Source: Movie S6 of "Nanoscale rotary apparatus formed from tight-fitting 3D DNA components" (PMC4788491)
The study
The authors assemble a nanoscale device from three DNA origami parts, a rotor unit and two clamp elements that close around it as a bearing. The bearing carries shape-complementary docking sockets for the rotor. Single devices are examined by fluorescence microscopy. No cells or organisms are involved.

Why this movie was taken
It records one surface-attached particle of the version with the short, 120-nm crank lever. Six cyanine-5 dyes mark the lever tip; six cyanine-3 dyes at the lever kink serve as a position reference in a separate channel. The text describes the frames as the cyanine-5 emission band, shown here as a single greyscale panel, so the bright spot reports the lever tip. Total internal reflection excitation, alternating lasers, 5 mM MgCl2. Exposure 50 ms per channel, effectively 100 ms per frame; many frames in the file appear to be repeats, so time per file frame is uncertain. The field is 50 by 50 pixels, with no scale bar or clock.

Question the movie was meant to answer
Does the position of the lever-tip signal change over time, and if so, how?

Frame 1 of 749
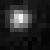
The device is a rotary joint folded entirely from DNA: a rotor unit sits in a bearing formed by two clamp elements, held by the fit of their shapes rather than by a covalent bond to the rotor. The bearing's sockets match the rotor's shape, so the rotor could dock at certain angles. Such contacts generally rely on base stacking between blunt helix ends, with magnesium screening the repulsion between DNA backbones. At 5 mM MgCl2, docking is probably weak enough to be reversible. No fuel or motor is described, so any turning would presumably be driven by thermal collisions with water. The experiment asks whether the 120-nm crank, which magnifies rotor angle into tip displacement, stays put, wanders or hops between preferred positions.

At the start, the lever tip is present and fluorescent: its cyanine-5 dyes give one compact spot, a few camera pixels wide, on a dark background. That spot is blurred by diffraction, so it shows where the tip is on average during the exposure, not the lever itself. Its slightly uneven shape could be noise or tip motion within 50 ms. One frame cannot tell a docked rotor from a mobile one; without the cyanine-3 reference, neither can it give the lever's angle.

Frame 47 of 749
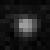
The lever tip has swung to a new position and stayed there, which suggests that the rotor left one orientation in its bearing and settled near another. The cyanine-5 spot jumps a little over two camera pixels in one step between frames 3 and 5, then shifts by only a fraction of a pixel for the rest of the interval. The first few frames are therefore the active phase. This pattern fits a thermally driven release followed by redocking, with stacking contacts breaking and reforming. A rotor wandering freely should scatter or smear the tip, and no sampled exposure after the jump shows that, although a very quick excursion could be averaged away.

A sudden jump followed by a pause argues against slow stage drift, although only the cyanine-3 reference can exclude the whole particle having shifted. The tip signal is about a fifth weaker than at the start and fluctuates. Dye blinking, tip height in the evanescent field or motion blur could all contribute, so this is not clear bleaching. One jump establishes neither a preferred direction nor a set of docking sites.

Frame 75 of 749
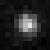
The rotor makes a complete round trip: it swings back to the orientation in which the recording began, stays only briefly, and is recaptured where it had been held. The lever tip jumps about two camera pixels at once, lands within a small fraction of a pixel of its opening place and is still there two frames later. By about frame 55 it is back near its former place, where it remains with sub-pixel jitter. I call this longer-held place the first orientation and the opening place the second.

During the return the cyanine-5 signal is stretched between the two places, about half of it at each. The tip therefore probably occupied both within a single exposure, although blending of successive exposures in the file would look the same. A split signal fits a swing much shorter than the exposure better than a slow sweep.

Returns to both earlier places fit reversible docking at fixed sockets, with thermal kicks freeing the rotor, better than free rotation, which would scatter the tip. One visit is thin evidence, though, and rocking of the whole particle is not excluded.

The tip is brighter during the visit, so the earlier dimming was not permanent bleaching.

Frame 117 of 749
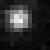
The rotor is now switching back and forth between two orientations, which makes reversible docking at preferred angles more convincing. The lever tip jumps a little over two camera pixels soon after the interval begins, landing where it was at the start of the recording. It dwells there with only sub-pixel jitter, returns close to its earlier place for a slightly shorter stay, then jumps again to nearly the same second position. The whole cyanine-5 signal relocates each time, so the dyes move together rather than blinking separately.

Probably thermal collisions break the stacking contacts at one socket, the lever swings quickly, and another socket captures the rotor. Dwells far longer than the unseen transit fit energy wells separated by barriers; unhindered rotation would scatter or smear the tip. The reversals give no sign of a driven direction, but the path between samples is hidden.

The tip is brighter in the second position, perhaps because it lies deeper in the evanescent field. Without the cyanine-3 reference, the whole particle rocking between two surface contacts remains possible.

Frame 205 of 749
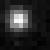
The rotor stays at the second orientation, in the longest unbroken-looking stay so far. The lever tip keeps its average place to within a fraction of a camera pixel, and the cyanine-5 signal is as compact at the end as at the start, without the lopsided spread of the earlier excursion. The socket here probably holds the rotor firmly enough that most thermal kicks only rattle it within the well.

A long stay after rapid switching does not require a change in the device: escape over a barrier is random, so short and long dwells are expected from the same site. One dwell cannot show that this well is deeper than the other, and quick round trips between samples could be missed. Temporary sticking of the lever to the surface would look the same.

The tip dims midway, then recovers to at least its starting brightness, so the dip is not permanent bleaching; blinking or a small height change could cause it.

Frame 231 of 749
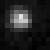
The rotor has left its long-held orientation, docked elsewhere for a while, and come back, so the long stay was not permanent sticking of the lever to the surface. The lever tip jumps a little over two camera pixels early in the interval, holds there with only sub-pixel jitter, then returns in one step to within about a third of a pixel of where it began. The fine pattern of the cyanine-5 spot changes during the stay, so this dwell is not one exposure repeated.

The other site is probably the first orientation: the jump size is similar and the tip is again dimmer there, as expected if each orientation holds the dyes at its own height in the evanescent field. Thermal escape and recapture by a second socket still explain this best, with swings too quick to catch. The small offset on return could be noise or motion within the well. Rocking of the whole particle is still not excluded.

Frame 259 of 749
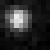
The rotor stays docked in the second orientation, with no hop to the first visible. The lever tip keeps within about half a camera pixel of its average place, well short of the roughly two-pixel jumps seen earlier. The cyanine-5 spot keeps changing its fine pattern, so the device is being sampled afresh and the steadiness is not just one repeated exposure.

Late in the interval the tip signal drifts sideways by up to about half a pixel and brightens. This is probably the docked lever flexing or the rotor shifting slightly within the same well, perhaps with the dyes moving closer to the surface. The offset is little more than the flicker between samples, so a third docking site cannot be claimed, and a slight tilt of the whole particle would look similar.

The brief dimming midway reverses, again arguing against permanent bleaching. Round trips between samples could still be missed.

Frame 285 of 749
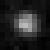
The rotor has hopped out of the second orientation and docked in what is probably the first. The lever tip moves a little over two camera pixels before the first sample of the interval, then stays to the end with only sub-pixel jitter. Both the jump size and the initial dimming match the earlier visit, so the bearing seems to recapture the rotor at a recurring angle, as a fixed socket would. The swing is again too quick to catch, fitting thermal escape over a barrier followed by stacking at another site.

The sideways drift just before this hop could have been loosening of the rotor, but one case cannot separate that from noise.

The cyanine-5 signal brightens late in this stay, then partly fades, without the tip jumping. Brightness is therefore a less reliable marker of orientation than the earlier notes implied; blinking or small height changes also contribute. Whole-particle rocking remains possible without the cyanine-3 reference.

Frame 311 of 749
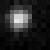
The rotor has left the first orientation and been recaptured in what is probably the second, completing another round trip between the two sites. The lever tip jumps nearly two camera pixels before the first sample of the interval, opposite to the previous hop, and then stays to the end within about half a pixel. Reversal along much the same path fits thermal escape and redocking in fixed sockets, and again shows no net driven direction.

Since the rapid switching began, the rotor has spent more of the sampled time in this second orientation than in the first. That hints at a slightly more stable dock here, but a handful of random dwells cannot establish it.

The cyanine-5 signal rises and falls strongly, more than once, while the tip barely moves. Dye blinking or small height changes are therefore more likely than rotor hops to cause this flicker. Rocking of the whole particle remains an alternative.

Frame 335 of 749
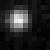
The rotor has made another complete round trip: it left the second orientation, was held in what is probably the first for most of the interval, and has just been recaptured in the second. The lever tip jumps about two camera pixels, stays there with only sub-pixel jitter, then returns in one step to within a fraction of a pixel of its starting place. That precise return fits a site fixed by the bearing, probably a stacking socket, with the swing itself still too quick to catch. The tip retraces the same displacement, so there is no sign of a driven direction.

The cyanine-5 signal is about a quarter dimmer on average during the visit and recovers on return. This partly restores the link between orientation and brightness that I weakened earlier, perhaps because the tip sits higher in the evanescent field at the first site. The spot is no broader there on average, so extra wobble of the lever is not indicated. Only in the last sample before the return does it stretch toward the second site, with about a fifth of the signal already there. The rotor may have hopped within that exposure, although photon noise could do the same. Whole-particle rocking remains unexcluded.

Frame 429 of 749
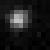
The rotor stays docked in what is probably the second orientation, with no hop to the first. The lever tip keeps its place to within about half a camera pixel, against roughly two pixels for a hop, and the cyanine-5 spot stays compact throughout. The socket therefore seems to recapture or hold the rotor well here, while thermal kicks only jostle the lever within the well.

This second long stay at the same site adds weight to the hint that its dock is the more stable one, although a few random dwells still cannot prove it. No exposure sampled along the stretch, at every second file frame, lies at the first site, so any visit there would have to be shorter than that.

The tip dims, recovers, then dims again and ends weaker than it began, all without moving. Brightness alone therefore cannot report orientation. Blinking or small height changes probably explain the flicker; loss of one of the six dyes could contribute to the final dimming, but it is too early to tell.

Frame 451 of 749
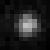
The rotor has just left the second orientation after its long stay and swung to what is probably the first. The lever tip holds its place to within about half a camera pixel until the last sample, then appears a little over two pixels away, matching the size of earlier hops. No intermediate position was caught, so the dock seems to hold until thermal kicks break its stacking contacts, after which the lever swings quickly. With only one sample at the new place, recapture by a socket cannot yet be told from a passing excursion.

The cyanine-5 signal brightened, dipped and brightened again before the hop, so the dimming I noted last time was not lasting dye loss. The tip is dimmer and more spread after the jump, as on some earlier visits to the first site, perhaps from greater height or wobble. This exit also argues against permanent sticking of the lever at the second site, though whole-particle rocking remains possible.

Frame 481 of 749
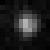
The rotor has been recaptured in what is probably the first orientation, which settles the question left by the last hop: it was not just a passing excursion. Through every sample of the interval the lever tip keeps its average place to within a fraction of a camera pixel, against roughly two pixels for a hop. The fine pattern of the cyanine-5 spot changes each time, so this is a real dwell and not one repeated exposure. Stacking at a bearing socket probably holds the rotor while thermal kicks jostle the lever within the well.

The tip signal stays broad and only moderately bright, with small flicker, much as on earlier visits to this site. That is consistent with a higher or more mobile tip here, but a spot centred between camera pixels would look similarly broad. Brief round trips between samples, and rocking of the whole particle, remain possible.

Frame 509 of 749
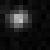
The rotor is switching rapidly again, with three hops between its two recurring orientations after two long dwells. The lever tip first jumps about two camera pixels to what is probably the second orientation and stays there for several samples. It then returns to the first for a shorter visit and is back near the second at the end. Each landing falls within about half a pixel of the earlier positions, as expected if fixed bearing sockets recapture a rotor freed by thermal kicks. The tip shuttles along the same displacement, with no net driven direction in the samples, although its path between them is hidden.

Fast switching after long stays needs no change in the docks, because random escape yields both. The last arrival is only one sample, so its duration is unknown.

The tip is usually brighter at the second site, yet it dims strongly there once without hopping, so brightness remains only a loose guide to orientation. Whole-particle rocking is still not excluded.

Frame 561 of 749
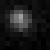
The rotor was recaptured in the second orientation, so the last hop I noted began a real stay rather than a passing visit. The lever tip keeps its average place to within about half a camera pixel in every sample, against roughly two pixels for a hop. A bearing socket probably holds the rotor while thermal kicks jostle the lever within the well. The return of a long dwell straight after rapid switching fits random escape from unchanged docks.

The tip is about a quarter dimmer through this stay than on earlier long stays at the same site, with no full recovery. Bleaching of one or more of the six cyanine-5 dyes is now plausible, though a change in tip height would also serve.

In the last sample the spot becomes less compact and clearly dimmer still, with its centre shifted slightly. The docked lever may be wobbling more, or the rotor may have left briefly within the exposure. Fewer photons would also make the spot look ragged, so this is not evidence of undocking. A similar drift preceded an earlier hop, but two cases make no rule. Whole-particle rocking remains possible.

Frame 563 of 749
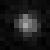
The rotor has swung out of the second orientation, ending its latest long stay, and the lever tip now sits where the first orientation probably lies. The centre of the cyanine-5 signal moves nearly two camera pixels, much as in earlier hops and well beyond the half-pixel jitter within a dwell. The move takes at most two file frames, as abrupt as the earlier hops. This fits thermal kicks breaking the stacking contacts, then a quick swing. One sample cannot yet show whether a socket has recaptured the rotor.

Just before the hop, the dim signal had a faint extension toward the new position, holding roughly a seventh of the light. The rotor may have begun leaving within that exposure, making the undocking I would not claim last time more plausible, though photon noise could produce the same shape. The tip is about equally dim before and after, so orientation alone does not explain the dimming. Whole-particle rocking is still not excluded.

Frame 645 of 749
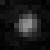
The rotor was recaptured in the first orientation, so the last swing led to a real dwell, and it is the longest stay at this site so far. The lever tip keeps its average place to within about half a camera pixel in every sample, with no hop back. The socket here probably holds the rotor, or quickly recaptures it, while thermal kicks jostle the lever within the well. This weakens my hint that the second dock is the more stable one: both sites can hold the rotor for long periods, and random escape makes a few dwells a poor measure of depth. Any round trip would have to fit between exposures sampled every second file frame.

The cyanine-5 signal keeps changing its fine pattern but is weaker than on most earlier visits here, much as it was during the last stay at the second site. A dimming shared by both sites fits lasting loss of some dyes better than a change of orientation. The spot is slightly broader than at the second site just before, which fits a looser tip, but its placement across camera pixels explains that equally well. Rocking of the whole particle remains unexcluded.

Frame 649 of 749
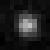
The rotor has left the orientation it was holding and come straight back, in the shortest clear round trip so far. The lever tip moves about two camera pixels, then returns to within a fraction of a pixel of its starting place, all within about four file frames. Almost the whole cyanine-5 signal relocates, so a few dyes blinking cannot explain it. Thermal kicks probably broke the stacking contacts, the lever swung out, and the original socket soon recaptured the rotor. The tip lands about half a pixel from where the second orientation is usually seen, so this is probably a visit to that site, but one sample cannot show whether the rotor docked there.

So short a visit shows that excursions can last little more than one exposure, and shorter ones would go unseen. The tip is dim while away and brighter on return, opposite to the usual pattern between the two sites, so brightness again fails to identify orientation. The last two frames look identical and may repeat one exposure, so the return is not yet a proven dwell. Whole-particle rocking remains possible.

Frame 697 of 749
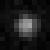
The rotor settled back into the orientation it had briefly left, probably the first, so the return I could not yet call a dwell was a real recapture. The lever tip keeps its average place to within about half a camera pixel in every sample, against roughly two pixels for a hop. The fine pattern of the cyanine-5 spot differs each time, so this stay is not one repeated exposure. The same bearing socket probably stacks the rotor again after a failed escape, while thermal kicks jostle the lever within the well.

No excursion like the last one recurs in the exposures sampled every second file frame, so any further escape here would have been shorter still. The tip signal is broad at first, dims midway, briefly sharpens and brightens, then weakens, all without a hop. Blinking or small height changes explain this flicker better than undocking. Whole-particle rocking remains unexcluded without the cyanine-3 reference.

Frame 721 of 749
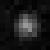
The rotor has left the first orientation, docked for most of the interval in what is probably the second, and just swung back. The lever tip jumps about two camera pixels, then holds in every sample to within a fraction of a pixel while the cyanine-5 spot keeps changing its fine pattern, so this is a real dwell. The last sample lies within about half a pixel of the start. The same two positions thus recur late in the recording, as expected if fixed bearing sockets capture the rotor by stacking and thermal kicks free it. The tip rests about a third of a pixel from its usual second place, so the rotor or lever may sit slightly differently in that well.

The exit also shows that the long, briefly interrupted hold at the first site was not lasting attachment of the lever to the surface. The swings fall unseen between samples, and whether the last one ended in recapture is not yet known.

The tip is more compact while away but no brighter than at the first site, so the earlier link between the second site and brightness has gone. Dye loss may have contributed, since the second-site signal has fallen most. Whole-particle rocking remains unexcluded.

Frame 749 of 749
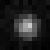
The rotor was recaptured in what is probably the first orientation, so the swing back I left open became a real dwell that lasts to the end of the recording. The lever tip keeps its average place to within about half a camera pixel in every sample, against roughly two pixels for a hop, and the cyanine-5 spot changes its fine pattern each time. A bearing socket probably holds the rotor by stacking while thermal kicks jostle the lever, although very brief round trips could be missed.

The tip signal flickers without a hop and ends brighter than it began, but it remains weaker than on the early visits to this site. Most of the dyes have evidently survived, while partial bleaching is likely.

Over the whole movie the tip position does change, by abrupt, reversible hops between two recurring places with irregular dwells and nearly equal total time at each. That fits thermally driven switching between docking sites, with no sign of driven rotation. The path between sites stays hidden, and only the cyanine-3 reference could exclude whole-particle rocking.

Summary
The device is a DNA origami rotor held by shape in a two-clamp bearing, with sockets that can probably dock the rotor by base stacking. Thermal collisions probably break these contacts and swing the crank until a socket recaptures it. The lever tip's cyanine-5 signal began at what my notes call the second orientation and had moved to the first by frame 5. It went back to the second at about frames 49–51, then held the first to 75. It occupied the second at 77–97, the first to 115, and the second at 117–205. Up to frame 449 it was mostly at the second, with visits to the first at 207–229, 261–285 and 313–333. It was at the first at 451–481, the second at 483–495, the first at 497–507 and the second at 509–561. It then held the first, except for a visit caught in one sampled exposure at 647 and a stay at the second at 699–719. In all there are 21 hops. Repeated file frames make durations in seconds uncertain.

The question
Yes, the lever-tip position changes over time. It hops abruptly and reversibly, by a little over two camera pixels, between two recurring places, with irregular dwells and seldom more than half a pixel of jitter within them. Frames 1, 231 and 429 show one place, and 563 and 749 the other. Almost every sampled exposure falls clearly in one place or the other. The plainest exception, frame 53, has about half its light at each, as expected if the rotor hopped within one exposure. The movie answers the positional question clearly, but the mechanism only partly. Hopping fits thermally driven switching between docking sites, and no driven direction is evident. The paper's other single-particle recordings give a useful contrast: in one the tip traces a complete ring, in another it favours two places but is often caught between them. So devices of this family can turn, and this one dwells far more distinctly. A later origami rotor also jumps between preferred angles without directional bias, though there mechanical slots rather than chemical bonds define them (PMC8654862). Without the cyanine-3 reference, rotation of this particle cannot be fully separated from whole-particle rocking.

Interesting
1. Neither site is favoured overall: the first holds 183 and the second 192 of 375 sampled exposures, over 11 stays each. The second dominates between frames 117 and 561 and the first afterwards, but random switching at constant rates gives a split at least this uneven in roughly one simulated recording in eight. A slow change in the docks is therefore unproven. Long recordings of many particles, tested for constant escape rates and across magnesium concentrations, would help.

2. The tip is about a fifth brighter at the second site early on, but the two are equally bright by the end, when both are weaker. Bleaching probably contributes, but should by itself dim both sites in proportion. Tip height, dye orientation or clipped display values may explain the rest. The first site is not consistently broader. Confidence is low; varying the excitation depth and polarisation, with calibrated photon counts, would test this.

3. Only two places recur, and this is fairly certain. At the second site the tip scatters about twice as far across the hop line as along it, as a rotor rattling in its socket would make the tip slide along a wide arc. That reading is a guess. Faster imaging, registration to cyanine-3, a known pixel size and socket-deleted variants would give the hop angle and identify the docks.

